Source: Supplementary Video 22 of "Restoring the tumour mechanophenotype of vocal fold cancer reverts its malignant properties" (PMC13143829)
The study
The authors compare non-cancerous (NC) human keratinocytes with patient-derived early (T1) and advanced (T3) vocal fold cancer cells, and study how cell adhesion, the extracellular matrix and mechanical forces influence their behaviour.

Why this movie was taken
It is one of a series on confluent monolayers of the three cell types, each given control IgG or integrin-blocking antibodies. This one shows NC cells (HaCaT, immortalised human keratinocytes) on plastic coated with collagen I and fibronectin. The medium contains two antibodies, P1B5 and P5G10 (10 µg/ml), that block the laminin-binding integrins α3 and α6; the exact time of addition relative to the first frame is not stated. Single panel, greyscale, label-free transmitted light (Incucyte S3, ×20), with no fluorescent marker. Stated interval 10 min for 24 h; the printed clock (days, hours, minutes) runs from 0d 0h 0m to 0d 22h 40m in the last usable frame. No scale bar.

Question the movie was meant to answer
How do the cells in a confluent NC monolayer move, individually and relative to their neighbours, over about a day with integrins α3 and α6 blocked?

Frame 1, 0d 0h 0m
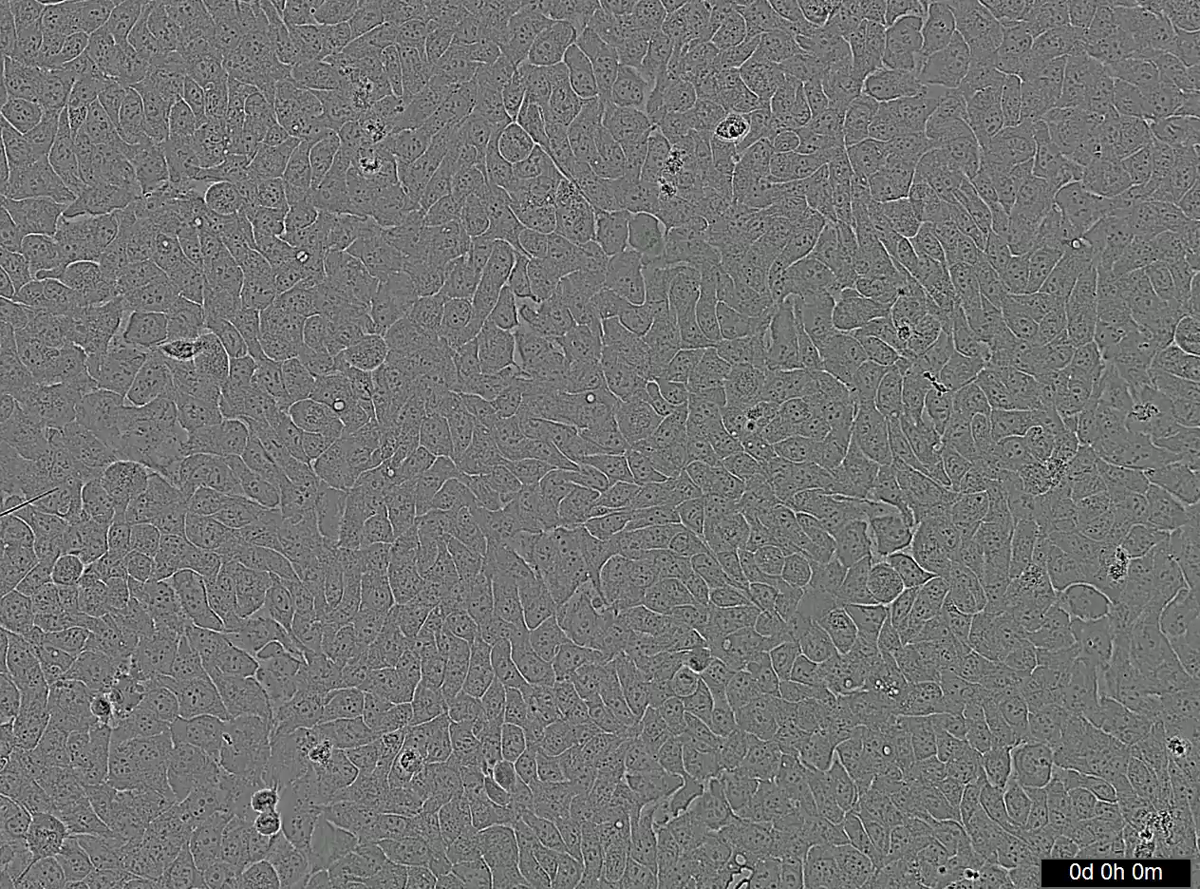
HaCaT keratinocytes form a sheet in which each cell is held from two sides. Cadherin junctions and desmosomes, coupled to actin and keratin, join it to its neighbours, while integrins anchor it below. Keratinocytes generally bind collagen I through α2β1 and fibronectin mainly through α5β1, and they also secrete their own laminin-332, which they grip with α3β1 and α6β4. P1B5 and P5G10 target that laminin grip and should leave the collagen and fibronectin receptors free. In other epithelia, crawling cells drag their neighbours through junctions, so crowding and adhesion together decide whether a sheet flows in coordinated streams or jams. The movie tests how this sheet moves with its laminin attachment blocked.

At the start the monolayer is essentially confluent: flat, polygonal cells with visible nuclei and nucleoli abut one another, with thin refractile borders and few small gaps. Cell shape varies from compact to elongated, so packing and tension are probably uneven. The sheet shows no widespread rounding or detachment, so adhesion is holding, although how long the antibodies have acted is unknown. A rounded pair near the lower left may be a cell finishing division, and scattered dark, granular clumps are probably dying cells or their remains. Motion cannot be judged from one frame.

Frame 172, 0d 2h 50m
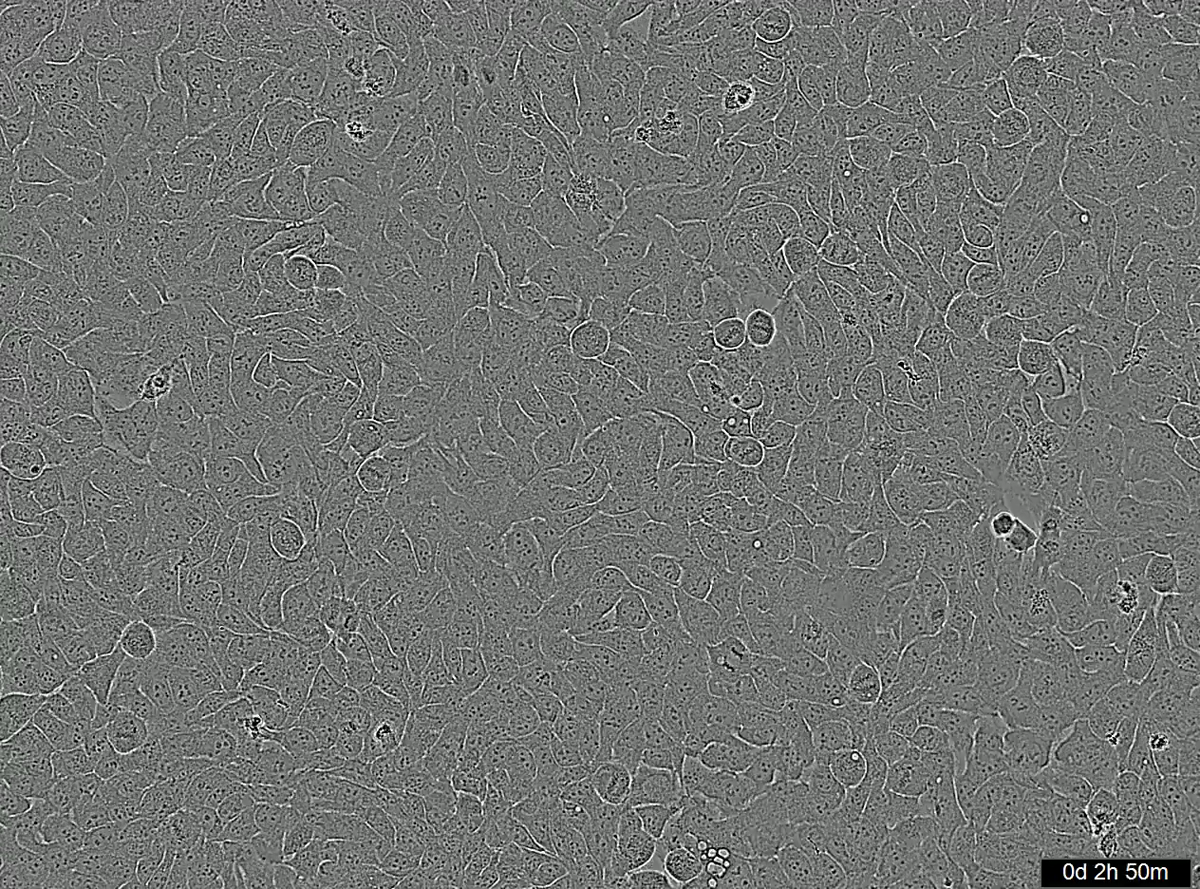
The keratinocytes keep dividing and rearranging without opening the sheet, so the cells are still anchored and coupled well enough to stay confluent with the laminin grip targeted. Near the right edge, one cell rounds by 0h 50m, is a pair by 1h 20m, and has settled back by 1h 50m. Another, rounded at 2h 20m, is a compact pair at 2h 50m. Some rounded cells show a dark band, probably a metaphase plate. The starting pair at lower left has also gone, supporting the division reading. Rounding and respreading probably force neighbours to yield and let them slip past one another.

Most of the sheet also drifts the same way, up and to the left, by about half a cell diameter on average and by roughly a cell diameter in the fastest patches. Only the lower-right region lags and turns aside, and a few clumps, such as one on the left that goes down and outward, move against the drift. Motion is therefore loosely coordinated over many cells but slow. Fibronectin and collagen receptors probably supply the traction, though residual laminin binding cannot be excluded.

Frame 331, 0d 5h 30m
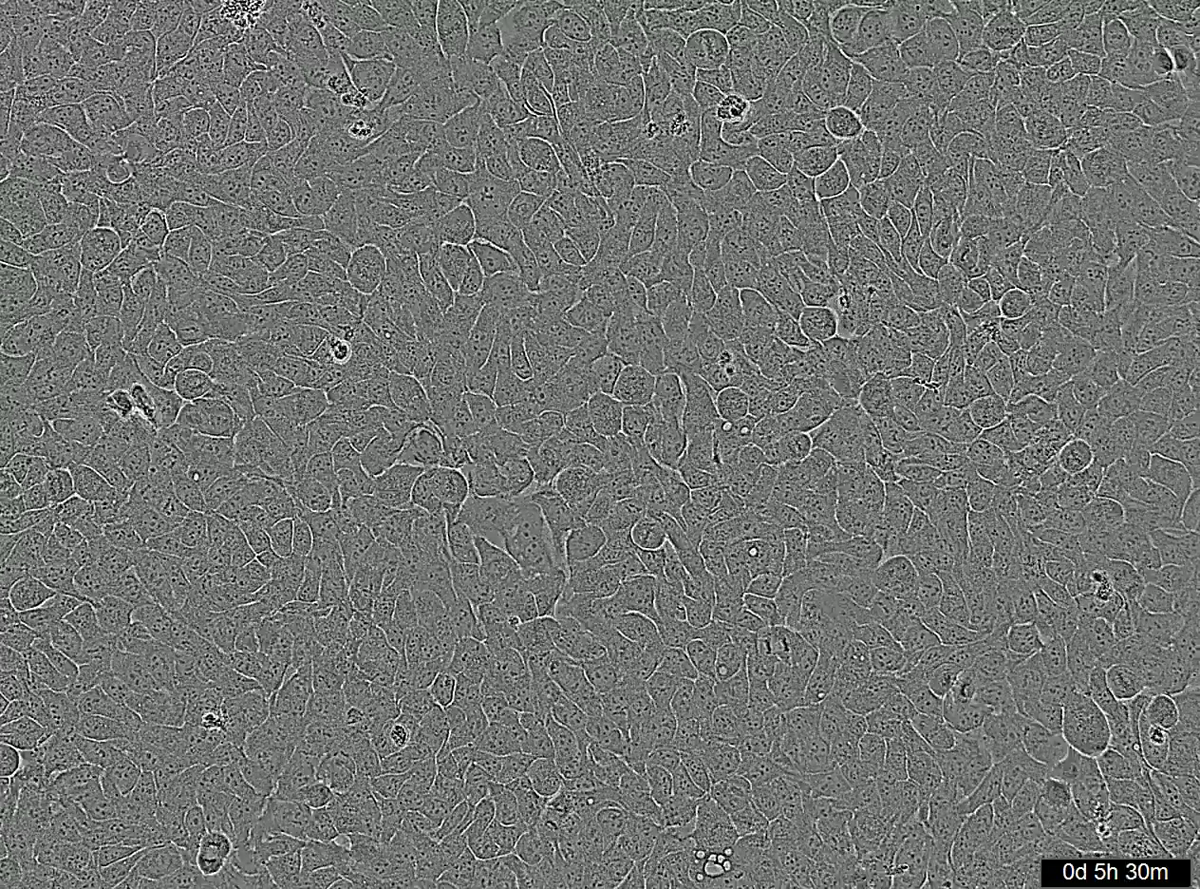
The sheet keeps turning over cells in place while staying closed, so junctions and the remaining matrix adhesions still cope with repeated local disturbance. In the left-central region, where a keratinocyte is narrow around a dark band at 4h 0m, a single round cell stands at 4h 30m to 4h 40m and has flattened back by 5h 0m. It is probably passing through mitosis, though the daughters are not resolved and a neighbour could have rounded instead. Another cell at right now shows two parallel dark bars, consistent with separating anaphase chromosomes. Respreading therefore proceeds, probably supported by collagen and fibronectin receptors. Compact dark bodies also appear at left by 5h 0m, and one persists; these are probably dying cells, though loose debris is possible.

The shared drift weakens. The left side still moves up and outward by a quarter to half a cell diameter in 2h 40m, the upper region almost stops, and part of the right side edges down, so the field average falls to about a fifth of a cell diameter. Two lower-left clumps separate in opposite directions. Local rearrangement is replacing the early common drift, with no sustained streaming.

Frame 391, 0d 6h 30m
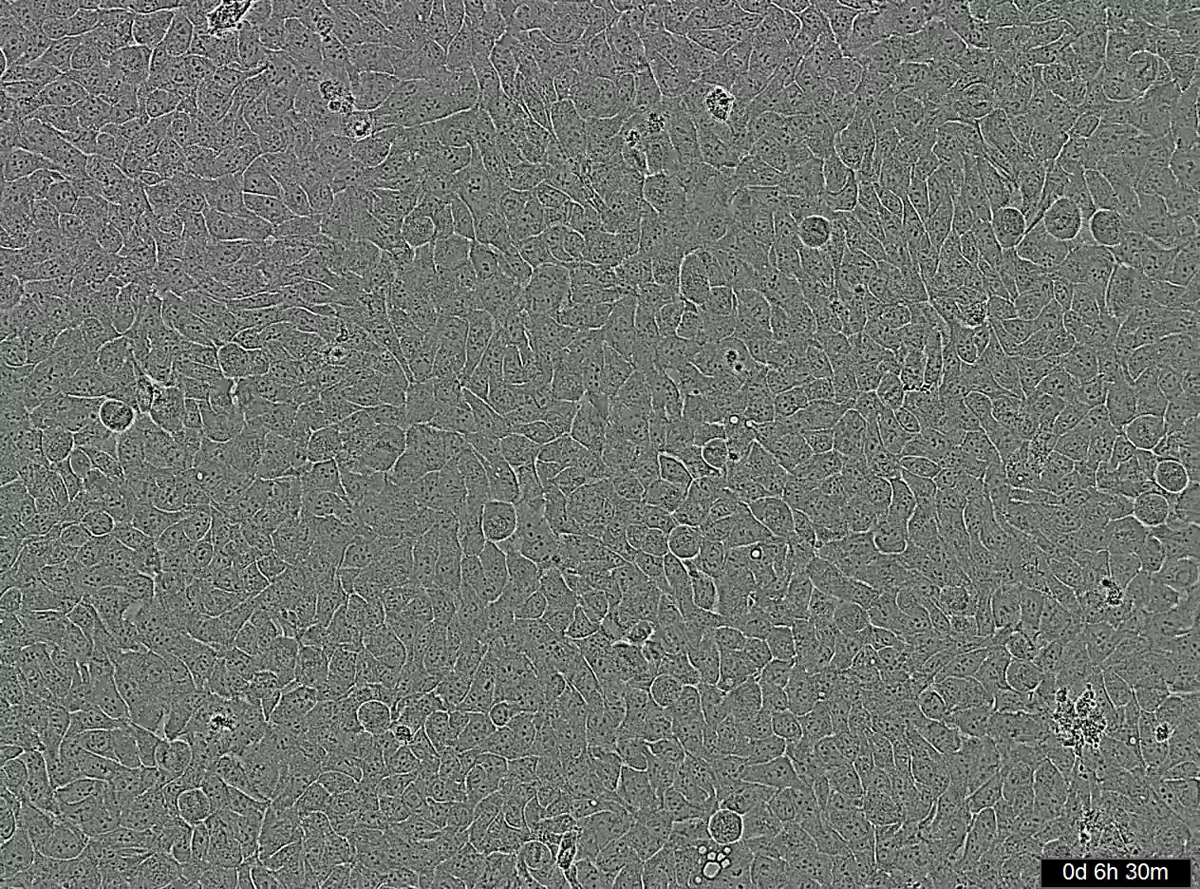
A keratinocyte dies within the sheet, and its neighbours keep the layer closed around it. The large cell near the lower right is still smooth-edged at 5h 30m, turns dark with a scalloped rim by 5h 50m, and has broken into a granular, blebbed cluster by 6h 0m that is still there at 6h 30m. Such fast blebbing fits apoptosis, in which caspases typically activate actomyosin contraction, though death during a failed mitosis is possible. No hole opens beneath it, so neighbours have probably spread in or squeezed the remains upward. Granular remains near the bottom edge below it also spread by 6h 0m, probably another death. Neither can be blamed on the integrin block from this movie alone.

Division also continues: the cell with parallel bars loses them by 5h 50m, consistent with finishing division, and rounded cells, including an adjacent pair at the right edge, have appeared by 6h 20m. The thin, smooth patch left of centre narrows as surrounding cells encroach. Most long-lived clumps barely shift, again favouring local exchange over streaming. The persistent dark body at left has shrunk to a small granular remnant rather than blending in, which supports reading it as a dying cell.

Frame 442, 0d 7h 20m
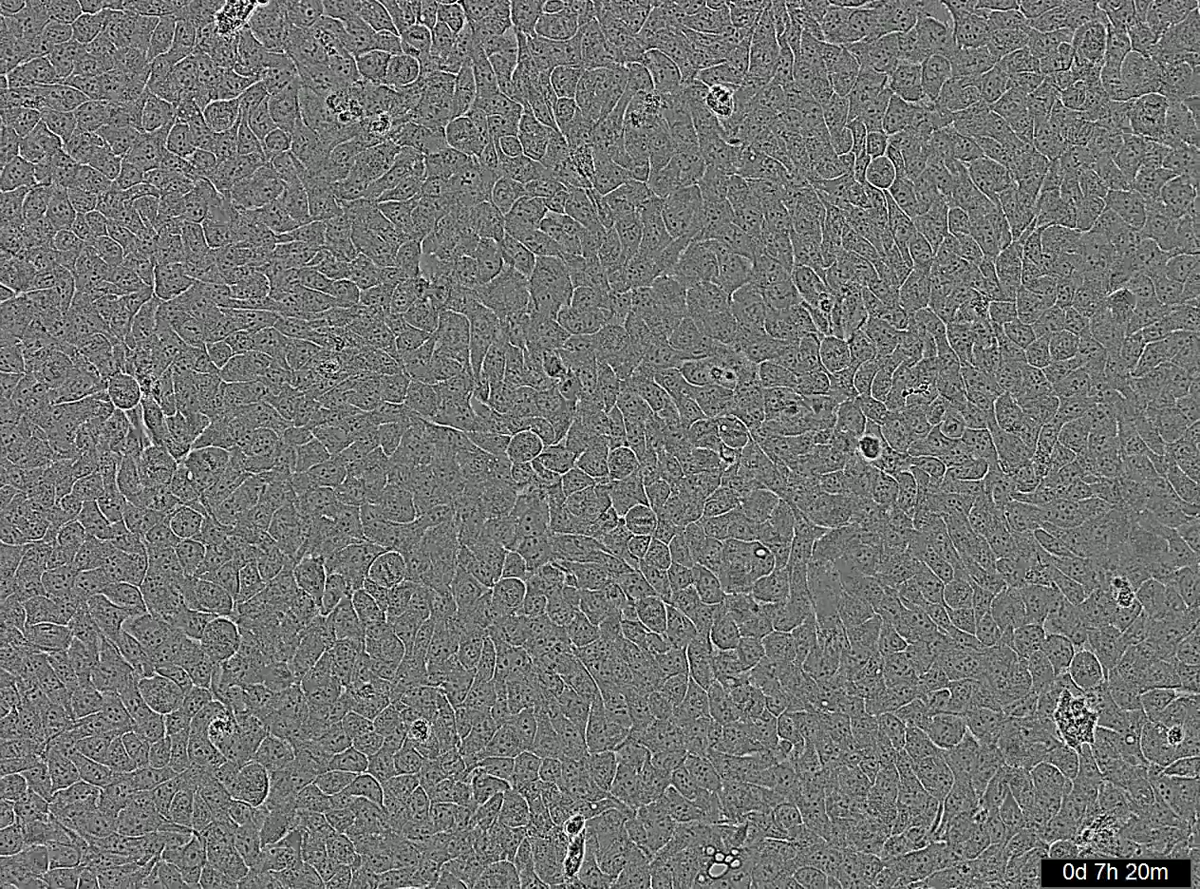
Mitosis dominates this interval, and the sheet absorbs several divisions at once with at most one small, brief opening. At upper right, rounded keratinocytes finish dividing within half an hour. One shows a band at 6h 40m, probably its metaphase plate, becomes a compact dark pair by 6h 50m, and has blended into the sheet by 7h 0m. Its two rounded neighbours also flatten away. A cell left of centre goes from a banded sphere at 6h 50m to a dark pair at 7h 0m and has respread by 7h 10m. Daughters therefore reattach quickly, probably through collagen and fibronectin receptors, and density has not yet stopped proliferation.

Farther up on the left, a small, smooth, sharp-edged patch stands beside another rounding cell from 6h 50m to 7h 10m and is covered by 7h 20m, when that cell has divided. It may be a narrow gap pulled open as the cell drew in, or a very thin lamella.

One right-central cell rounds by 7h 0m but is small and dark by 7h 20m, so it may be dying or dividing along the viewing axis. The remains of the 6h 0m death have drawn into a tighter clump over a closed layer. Clumps and surrounding cells move well under half a cell diameter, so sustained streaming still seems absent.

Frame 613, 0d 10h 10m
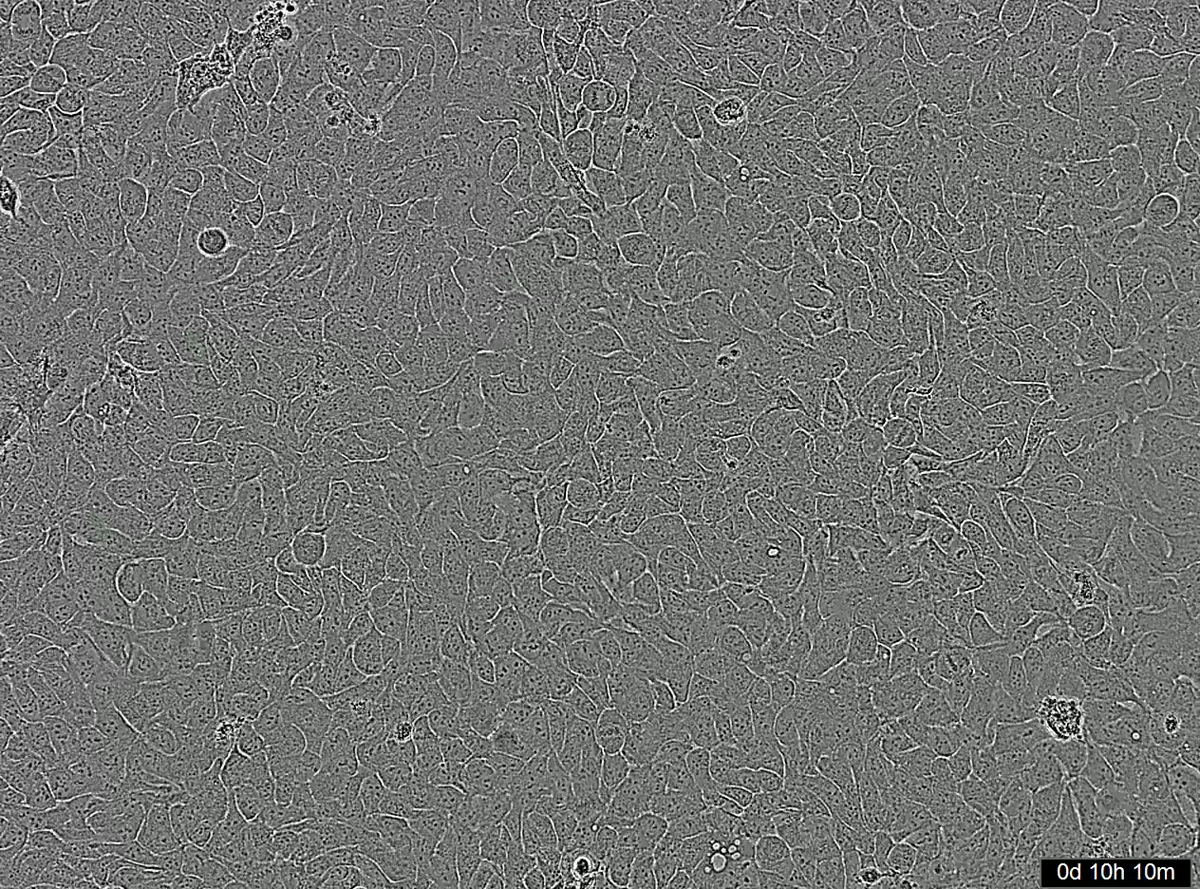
The monolayer still replaces and repositions cells without opening, but some cells now stay rounded longer than the quick divisions seen earlier. Two cells on the left, one rounded from 8h 10m to 9h 10m and gone by 9h 40m, another from 9h 10m to 10h 10m, may be delayed in mitosis, respreading poorly or dying; their fates are unresolved. Elsewhere mitosis looks brisk: at right-central, a cell with a probable metaphase plate at 8h 40m has blended in by 9h 10m. The small dark cell seen there at 7h 20m is gone by 7h 50m, so a division seems more likely than I allowed, though it could have detached.

A granular, irregular mass extends into the upper left by 9h 10m and persists, and granular remains appear at the left edge by 10h 0m; both are probably deaths, with no gap beneath. On the right, one clump moves left by over half a cell diameter while those below it barely shift. The surrounding cells move a little less, and neighbouring patches drift in different directions, consistent with cells sliding past one another near the newly stretched cells there.

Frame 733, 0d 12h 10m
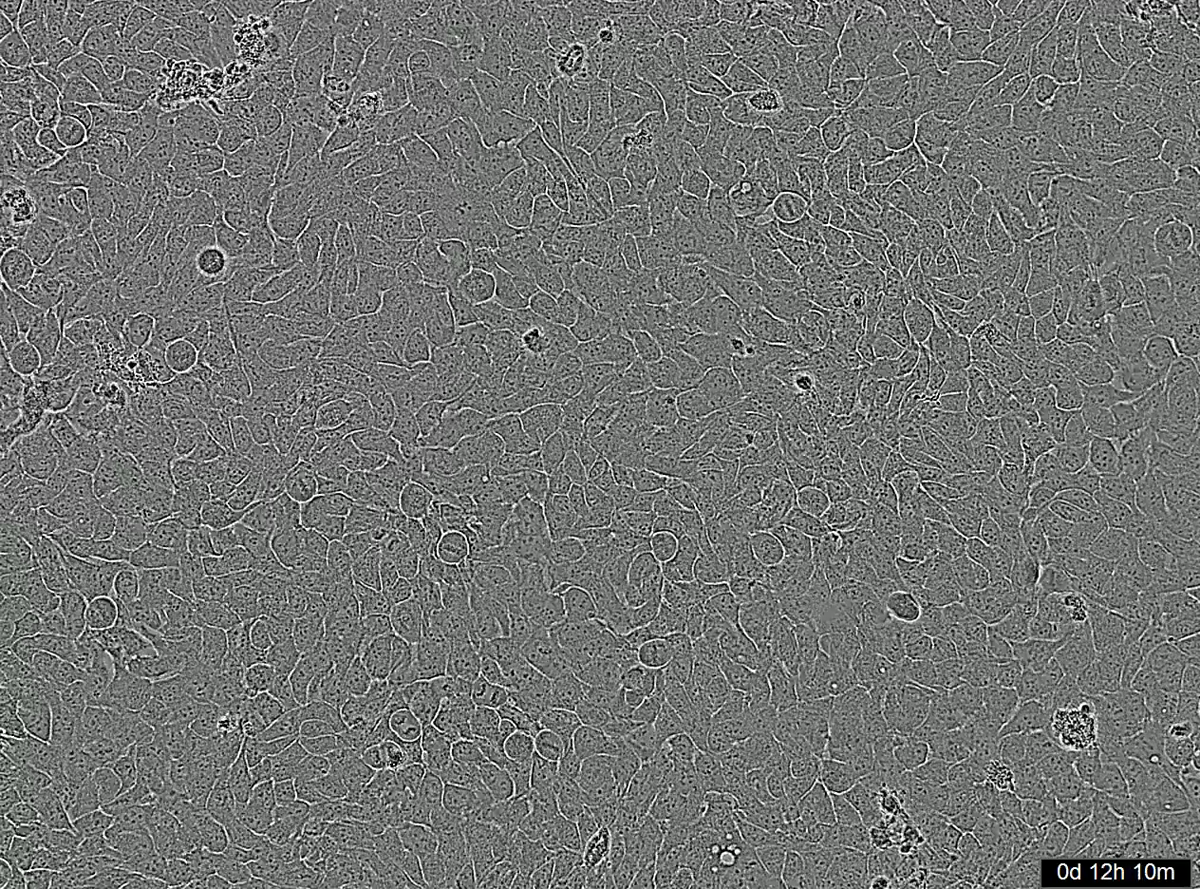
Division and death now run side by side, and the sheet stays closed through both. Of the two unresolved rounded cells on the left, the later one is still round, at least three hours after rounding, and increasingly granular; this rules out a normal quick division and suggests prolonged mitotic arrest, death or lost attachment. A cell rounding beside it at 10h 30m is a pair at 11h 0m and has flattened by 11h 30m, and one to its right rounds, splits and respreads by 11h 30m, so local adhesion still supports recovery.

Near the bottom right, distorted cells at 11h 10m become a granular cluster by 11h 50m, and a fresh granular burst appears at the left by 12h 10m; both are probably deaths. Compact dark bodies also persist in the centre, perhaps shrunken dying cells. The remains are accumulating, but a control-IgG sheet gathers a similar amount by this age, so nothing here points to the integrin block. Apart from a small whole-field jump near 12h 0m, which every well shares and is therefore the stage, cells shift by about a sixth of a cell diameter, with the left side still edging outward. An upper-central clump moves farther, about half a cell diameter to the right.

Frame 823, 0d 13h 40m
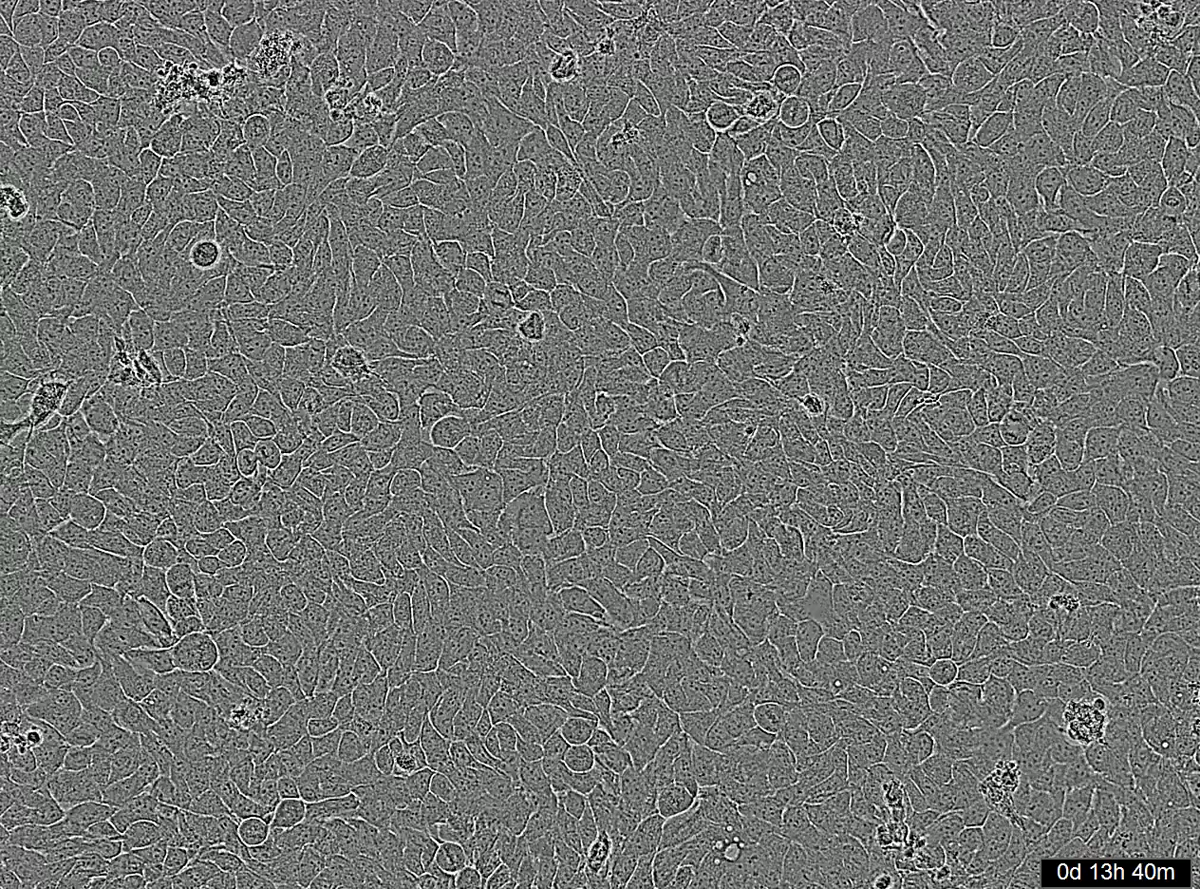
The keratinocytes still divide in a closed sheet, so their junctions and remaining matrix grip cope with each rounding cell. Left of centre, one has rounded by 12h 50m; by 13h 10m thin strands join it to its surroundings, perhaps retraction fibres or tethered neighbours. It shows a band, probably the metaphase plate, at 13h 20m and is an indented pair at 13h 40m.

The isolated round cell on the left is an exception: it is still round after at least 4.5 hours, so arrest, death or lost attachment remain the likely readings. Nearby, a granular cluster appears by 13h 20m, probably another death, with no gap around it. Another appears at the lower-left edge by 12h 40m, though it may have drifted in.

The sheet has slowed: its cells now move at about half their speed in the first three hours, and the shared drift has gone. Two persistent dark bodies near the centre still move in opposite directions, one by almost half a cell diameter and the other by a quarter, so small patches continue to exchange and the sheet is not fully jammed. Crowding by repeated division is the likely brake.

